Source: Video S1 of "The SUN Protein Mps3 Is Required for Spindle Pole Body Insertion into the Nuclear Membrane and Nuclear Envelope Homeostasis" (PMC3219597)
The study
The authors examine what Mps3, a nuclear membrane protein and spindle pole body component of budding yeast (Saccharomyces cerevisiae), does in spindle pole body duplication and at the nuclear envelope. They use domain mutants and galactose-driven expression of wild-type MPS3 or of a P-loop point mutant, MPS3-G186K.

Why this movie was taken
It is the wild-type MPS3 overexpression control, to be compared with similar films of the mutant. Cells carry GAL-MPS3 as well as the normal MPS3 gene and are in medium with 2% raffinose and 2% galactose, which turns on GAL-MPS3, on an agarose pad at 23°C (room temperature). Red: HDEL-dsRed, marking the nuclear membrane and ER. Green: Pus1-GFP, marking the nucleus. Single panel; each frame is a confocal maximum projection of 17 planes 0.7 µm apart. The printed clock runs from 60 to 208.5 min, about 1.35 min per frame; the methods say imaging began 1 h after galactose addition. Scale bar 5 µm.

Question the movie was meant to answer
How do the nuclei and the nuclear membrane look and behave over time in cells overexpressing wild-type MPS3?

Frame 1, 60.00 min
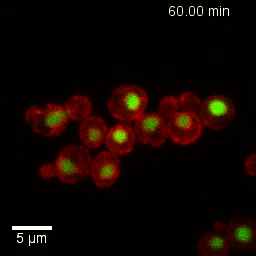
Budding yeast divide by closed mitosis: the nuclear envelope stays intact, and the spindle pole bodies that organise microtubules are embedded in it. One nucleus must therefore stretch through the bud neck and split, carrying its membrane with it. Mps3 spans the inner nuclear membrane and also works at the spindle pole body, where its duplication depends on it. Galactose is now driving extra wild-type Mps3, so the film asks whether surplus protein alone disturbs the envelope or nuclear division, as a baseline for the G186K mutant.

One hour into induction, the nuclei still look normal. Pus1-GFP, a nuclear tRNA-modifying enzyme, is concentrated in one compact, round to slightly oval body about 2 µm across in each large cell, so the nuclei are retaining their contents. HDEL-dsRed fills the ER lumen, outlining the cell cortex and, in several cells, a rim around the nucleus; I see no obvious lobes or extra membrane layers, although projection could hide fine folds. The cells are unsynchronised. Several small bud-like cells contain ER but no Pus1-GFP, including the bud on the lower-left mother, as expected when cortical ER is inherited before the nucleus. Pus1-GFP brightness varies between cells, probably reflecting different expression levels.

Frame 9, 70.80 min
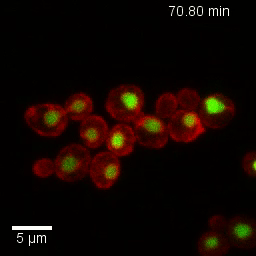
Surplus wild-type Mps3 has not stopped nuclear division: the upper-left pair completes nuclear inheritance here. The mother's nucleus was already oval and pointing toward its nucleus-free bud. A small Pus1-GFP-filled portion then appeared at the neck and expanded in the bud within about 5 min, leaving one compact nucleus on each side. That speed fits anaphase spindle elongation pulling the intact envelope through the neck, and retained Pus1-GFP argues against gross leakage. A functional bipolar spindle is therefore likely in this cell, though spindle poles are not labelled, and they may have duplicated before much Mps3 accumulated.

Other cells are at different stages. The lower-left bud enlarges, still without a nucleus, while the cell beneath the two small nucleus-free cells concentrates ER at one side and pushes out a pointed protrusion, probably a new bud. In the brightest cell the nucleus becomes angular, with an ER strand reaching the cortex. This could be normal positioning or early envelope distortion.

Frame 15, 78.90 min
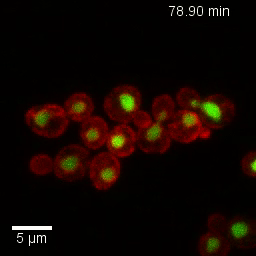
Two more nuclei enter their buds within about 5 min of each other, so surplus wild-type Mps3 is still compatible with closed mitosis. In the central cell, the nucleus turns toward a bud and elongates, then threads a narrow Pus1-GFP-filled extension through the neck from about 75 min. By 78.9 min the extension has swollen at its bud end, but a bridge remains. The brightest nucleus follows at about 77.5 min, sending a small lobe into its own bud. Spindle elongation, with astral microtubules orienting the nucleus, probably drives both. The two small nucleus-free cells are therefore buds of different mothers.

The brightest nucleus had a point on the side away from its bud, which disappears as the lobe enters. This favours transient spindle or cortical pulling over lasting envelope distortion.

In the upper-left pair, the mother's nucleus moves away from the neck, consistent with late-anaphase separation. The pointed protrusion is now a rounded, ER-filled bud, while the lower-left bud remains without a nucleus.

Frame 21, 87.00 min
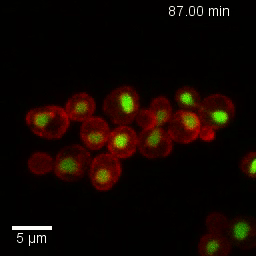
The brightest nucleus separates into two masses, with no visible obstruction from surplus wild-type Mps3. Its bud lobe fills until about 83 min, when the nucleus is a near-symmetric dumbbell. The masses then move toward opposite ends of mother and bud while the Pus1-GFP bridge thins, within about 10 min of entry, to a faint strand at about 5% of the mother's nuclear signal. This fits late spindle elongation drawing nucleoplasm into both halves and squeezing the envelope between them into a narrow tube. The strand still links them at 87 min, so partitioning of the contents is nearly complete but the envelope has probably not been severed. Both masses retain Pus1-GFP, arguing against a gross leak.

The central nucleus started earlier but lags: it still straddles the neck, its two tapered lobes close together and barely farther apart. It may be paused with a short spindle in the neck, or elongating slowly; one cell cannot tie this to Mps3.

The neighbouring cell's new bud, lying against the brightest mother, enlarges packed with ER, and the lower-left bud still lacks a nucleus, so bud growth and ER inheritance continue ahead of nuclear entry.

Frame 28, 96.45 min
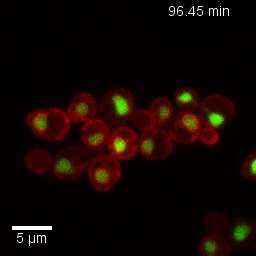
The central nucleus that had lagged now finishes separating, so its delay was temporary and surplus wild-type Mps3 has not blocked it. Its two lobes pull apart from about 88 min, and by 92 min the mother's portion sits well back from the neck, with only a faint strand between them. By 96 min both are compact and retain Pus1-GFP. The spindle probably resumed or sped up elongation.

The brightest pair stays joined by its thin strand through 96 min, while the nuclei move to about 5 µm apart and then ease slightly closer. The strand carries a faint HDEL signal and a steady trace of Pus1-GFP, about 5% of the mother's nuclear level, which suggests a drawn-out envelope tube, squeezed nearly free of nucleoplasm and not yet severed. The nuclei taper toward it, consistent with tension.

In the large upper cell, the oval nucleus points toward an enlarging nucleus-free bud, and the lower-left nucleus shifts toward its own bud. Both may be positioning for division, but neither has entered.

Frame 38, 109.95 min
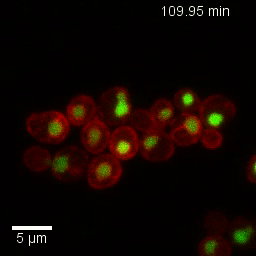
The brightest pair finally resolves its division. From about 98 min the strand breaks up near the bud's nucleus; what remains is a short stub on the mother's nucleus, which is absorbed by about 102 min. Both nuclei then lose their taper and round up with Pus1-GFP retained. The envelope tube has probably been severed and resealed, roughly 12 min after the main nuclear masses parted, showing that closed mitosis can finish with surplus wild-type Mps3.

The upper large nucleus instead stretches within its mother. From about 103 min it forms a broad mass with a narrowing Pus1-GFP lobe extending away from the presumed bud, toward an ER-rich patch of cortex. An elongating spindle could push out such a lobe before nuclear entry, but envelope distortion is equally possible.

In the upper-left mother, which divided by 71 min, the intact nucleus moves from beside a smaller bud-like lobe on its far side back into the cell body, mostly by 103 min. Microtubule pulling probably repositions it; it does not divide. The lower-left nucleus abuts the neck, with a faint trace of Pus1-GFP there from about 109 min that may mark first entry.

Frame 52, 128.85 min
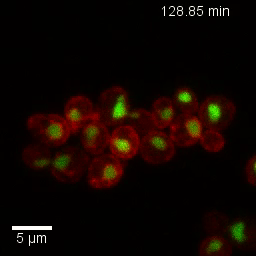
Two more nuclei send envelope into their buds, but more slowly than those that divided earlier. The trace of Pus1-GFP at the lower-left neck was indeed first entry: it becomes a small lobe by about 117 min and is longer inside the bud by 129 min, yet most nucleoplasm still sits in the mother. The upper large nucleus pushes a narrow, dim extension into its bud from about 119 min, and ten minutes later it has barely filled. The mother's portion stays pear-shaped, its taper still pointing away from the bud. A slowly elongating spindle could stretch it both ways, but an envelope protrusion without chromosomes would look similar. Accumulating Mps3 might contribute, as might imaging stress or cell-to-cell variation; the film cannot separate these.

The brightest mother's nucleus drifts to the cell centre with no new bud visible, as expected soon after division. The bud lying against it belongs to the neighbouring cell and is still without a nucleus. ER gathers at one cortical site in the bottom cell and in the former daughter of the upper-left pair, probably preparing new buds. Pus1-GFP remains nuclear, so no gross leakage is apparent.

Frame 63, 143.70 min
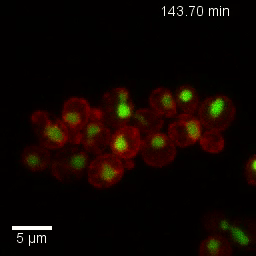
Surplus wild-type Mps3 still lets some nuclei divide cleanly, while one looks stalled. The lower-left nucleus, slow to enter its bud, separates within minutes: the bridge thins by about 134 min, some 26 min after first entry, and both halves then round up and move apart to about 5 µm. Late spindle elongation probably drives this.

The upper large nucleus instead keeps its dim bud extension barely filled about 25 min after entry. Its mother portion becomes waisted, with a bright body near the neck and a dimmer lobe opposite. A spindle stuck within the mother could do this, but so could envelope expansion: in other work, mitotically delayed yeast extend the envelope beside the nucleolus (PMC10298490). The film cannot identify the cause.

In the lower-right cell, a nucleus threads into its bud from about 134 min, forming a small knob on a narrow bridge. The brightest mother's nucleus briefly grows a point although that cell has no visible bud, so cytoskeletal pulling or local envelope distortion fits better than nuclear entry. An ER-filled bud emerges at the former upper-left daughter's ER patch, with its nucleus beside the new neck. Another tiny bud appears where the bottom and strongly HDEL-labelled cells touch, so its mother is unclear.

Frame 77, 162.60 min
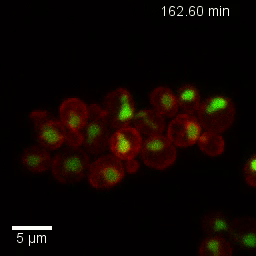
Nuclei respond unevenly to the same induction: the lower-right nucleus divides, while the upper large one still fails to fill its bud. In the lower-right cell, the knob enlarges and the bridge thins mainly between 150 and 160 min. By 162.6 min two compact, Pus1-GFP-retaining nuclei sit about 4 µm apart with a faint strand between them, as expected of late spindle elongation. That is some 26 min from entry to separation, slower than the 8–15 min of the first three divisions.

The upper large nucleus extends its dim, narrow process deeper into the bud, now a kinked streak about 3 µm long, more than 40 min after entry. Its mother portion remains a bright body with a tapering lobe. Envelope extending without most of the nucleoplasm or chromosomes fits, but chromatin is unlabelled.

From about 153 min, an HDEL focus with faint Pus1-GFP appears at the neck of the neighbouring cell's bud, with that cell's nucleus abutting it, so nuclear entry is starting. It stays small and dim for the next ten minutes.

The brightest mother's nucleus becomes elongated and bent while the cell has no visible bud, so a long anaphase spindle is an unlikely cause. Cytoskeletal pulling or envelope distortion fits better.

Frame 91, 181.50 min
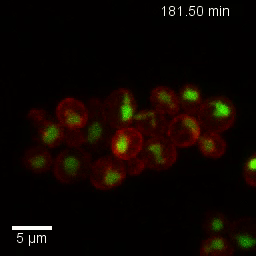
Surplus wild-type Mps3 still permits division, but slowly. In the neighbour of the brightest mother, the small dim trace that entered the bud at about 153 min waits until about 170 min, then fills with Pus1-GFP within a few minutes. By 181.5 min the bud holds a compact nucleus, while the mother's main mass has moved back from the neck and flattened along the cortex; a tapered Pus1-GFP bridge still joins them. Spindle elongation probably drives this. The lower-right pair's strand fades by about 175 min, consistent with envelope severing.

The upper large nucleus remains stalled an hour after entry. Its thin process now bends sharply inside the bud, as excess envelope or a buckled spindle might, while most Pus1-GFP stays in the mother.

Irregular nuclei are becoming commoner, including in cells without visible buds. Below the stalled bud, a previously oval nucleus grows a bent lobe from about 169 min, and the brightest mother's nucleus becomes more compact, then angular again. Accumulating Mps3 might promote envelope expansion, but cytoskeletal pulling or imaging stress remain possible; an anaphase spindle is unlikely in unbudded cells. Pus1-GFP stays nuclear throughout.

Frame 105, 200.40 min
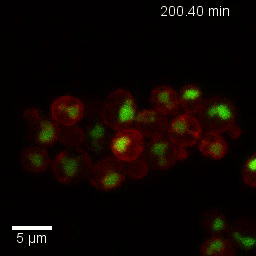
The stalled upper nucleus relaxes without having divided evenly. Between about 184 and 194 min its kinked process in the bud shortens and rounds into a small HDEL-rimmed compartment with dim Pus1-GFP, while the mother's taper on the opposite side broadens back into the main mass. Because both ends relax together, a long, buckled spindle that has now disassembled becomes more plausible, though elastic recoil of excess envelope could look similar. Whether the bud compartment holds chromosomes or remains connected is unknown.

Irregularity elsewhere is harder to blame on anaphase. The bent nucleus below that bud narrows into a body and small lobe, and the brightest mother's nucleus gains a dimmer side lobe from about 184 min. Both distortions began before each cell pushed out a tiny ER-filled bud, at about 188–190 min. Spindles should be absent or short at this stage, so local envelope expansion or cytoskeletal pulling fits better; a role for Mps3 remains a guess. The nucleus in the strongly HDEL-labelled central cell also stretches and curves along the cortex, then becomes compact again by about 199 min.

The neighbour's bridge closes by about 189 min, roughly 35 min after entry. Its mother's nucleus then leaves the cortex and rounds up, consistent with mitotic exit.

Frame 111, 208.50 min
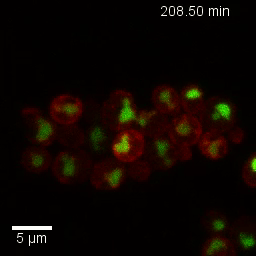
The stalled upper nucleus stretches again, so the relaxation was not a final exit. Its bud compartment narrows into a streak by about 204 min, then gathers brighter Pus1-GFP near the neck by 208.5 min, while the mother's portion draws out a column on the opposite side. Renewed cytoskeletal pulling or a still-active spindle could do this. The change weakens my suggestion that the spindle had disassembled; flexible excess envelope remains possible.

The brightest mother's side lobe folds back against a more compact nucleus as its bud grows, so that distortion is dynamic. The bent nucleus keeps its small lobe beside an enlarging, nucleus-free bud, and the nucleus in the strongly HDEL-labelled central cell, curved earlier and then compact, becomes lobed again. Such reversals fit a flexible envelope under changing forces better than a fixed deformity.

As filming ends, Pus1-GFP is still nuclear. Surplus wild-type Mps3 has allowed six complete divisions without gross leakage. Clearly indented nuclear outlines rose from about 1% in the first 20 min to about 29% after 183 min, but without an uninduced comparison they cannot be attributed to Mps3.

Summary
Budding yeast divide inside an intact nuclear envelope, so spindle elongation must carry nucleoplasm and membrane through the bud neck before the envelope bridge is severed. At 60 min of induction, nuclei were compact, with Pus1-GFP retained and HDEL-dsRed marking the cell cortex and some nuclear rims. Six mother-bud pairs then placed nuclei on both sides of the neck: one by about 70 min, the brightest and central pairs by 87–92 min, and others by about 136, 161 and 189 min. Entry to separation took 8–15 min in the first three, but about 26, 26 and 35 min in the last three. Thin strands sometimes outlasted separation. One nucleus behaved differently, extending a narrow process into its bud from about 119 min; it kinked, shortened and restretched without dividing evenly by 208.5 min. Bent or lobed nuclei became commoner, rising mainly after about 165 min and including cells with no bud or only a tiny one. Spindles and chromosomes were unlabelled, so the forces are inferred.

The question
The movie answers this partly. With wild-type MPS3 induced, nuclei start single and compact, retain Pus1-GFP, and complete closed mitosis in six cells; 60, 87 and 162.6 min show this best. I see no obvious stacked or massively expanded membrane, although the maximum projection could hide fine folds or extra layers. A review reports extra bilayers with G186K but not with wild type (PMC7058695). Nuclear shape does not stay normal: one nucleus stalls, and clearly indented outlines rise from about 1% (60–80 min) to 29% (183–209 min). In the companion G186K film, the same measure rises sooner (20% against 5% at 146–164 min) but ends similarly, at about 31%. Late irregular shape is therefore not unique to the mutant. With one film each, no uninduced control and no Mps3 measurement, the cause could be Mps3, mitotic delay or imaging stress.

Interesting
1. One nucleus stretched both into its bud and away from it for about 90 min. It could contain a buckled spindle, or an envelope extension without chromosomes. The stall is clear but its cause is not. Labelled tubulin, spindle poles and histone, with and without galactose, would distinguish these.

2. The last three nuclear divisions took two to four times as long as the first three. In other work, Mps3 overexpression is lethal in the cold and Mps3 is suggested to stiffen membrane (PMC7058695), so accumulating protein might slow nuclear passage. Six cells are too few, and light exposure and time on the pad also increased. Filming uninduced cells, and induced cells first imaged at 150 min, would separate these.

3. In the brightest pair, a strand with faint HDEL and about 5% of the nuclear Pus1-GFP outlasted separation of the main masses, breaking at about 98–102 min and leaving a stub on the mother's nucleus. Envelope severing may lag behind nucleoplasm partitioning; I am moderately confident. Photobleaching one nucleus would test continuity, and a spindle marker would show whether microtubules hold the tube open.

4. Late nuclei carried dim side lobes, some before or just as a bud emerged, when spindles should be absent or short. Local envelope expansion is possible, perhaps beside the nucleolus, but I have low confidence because cytoskeletal pulling would look similar. A nucleolar marker, electron microscopy and brief microtubule depolymerisation would test this against uninduced cells.

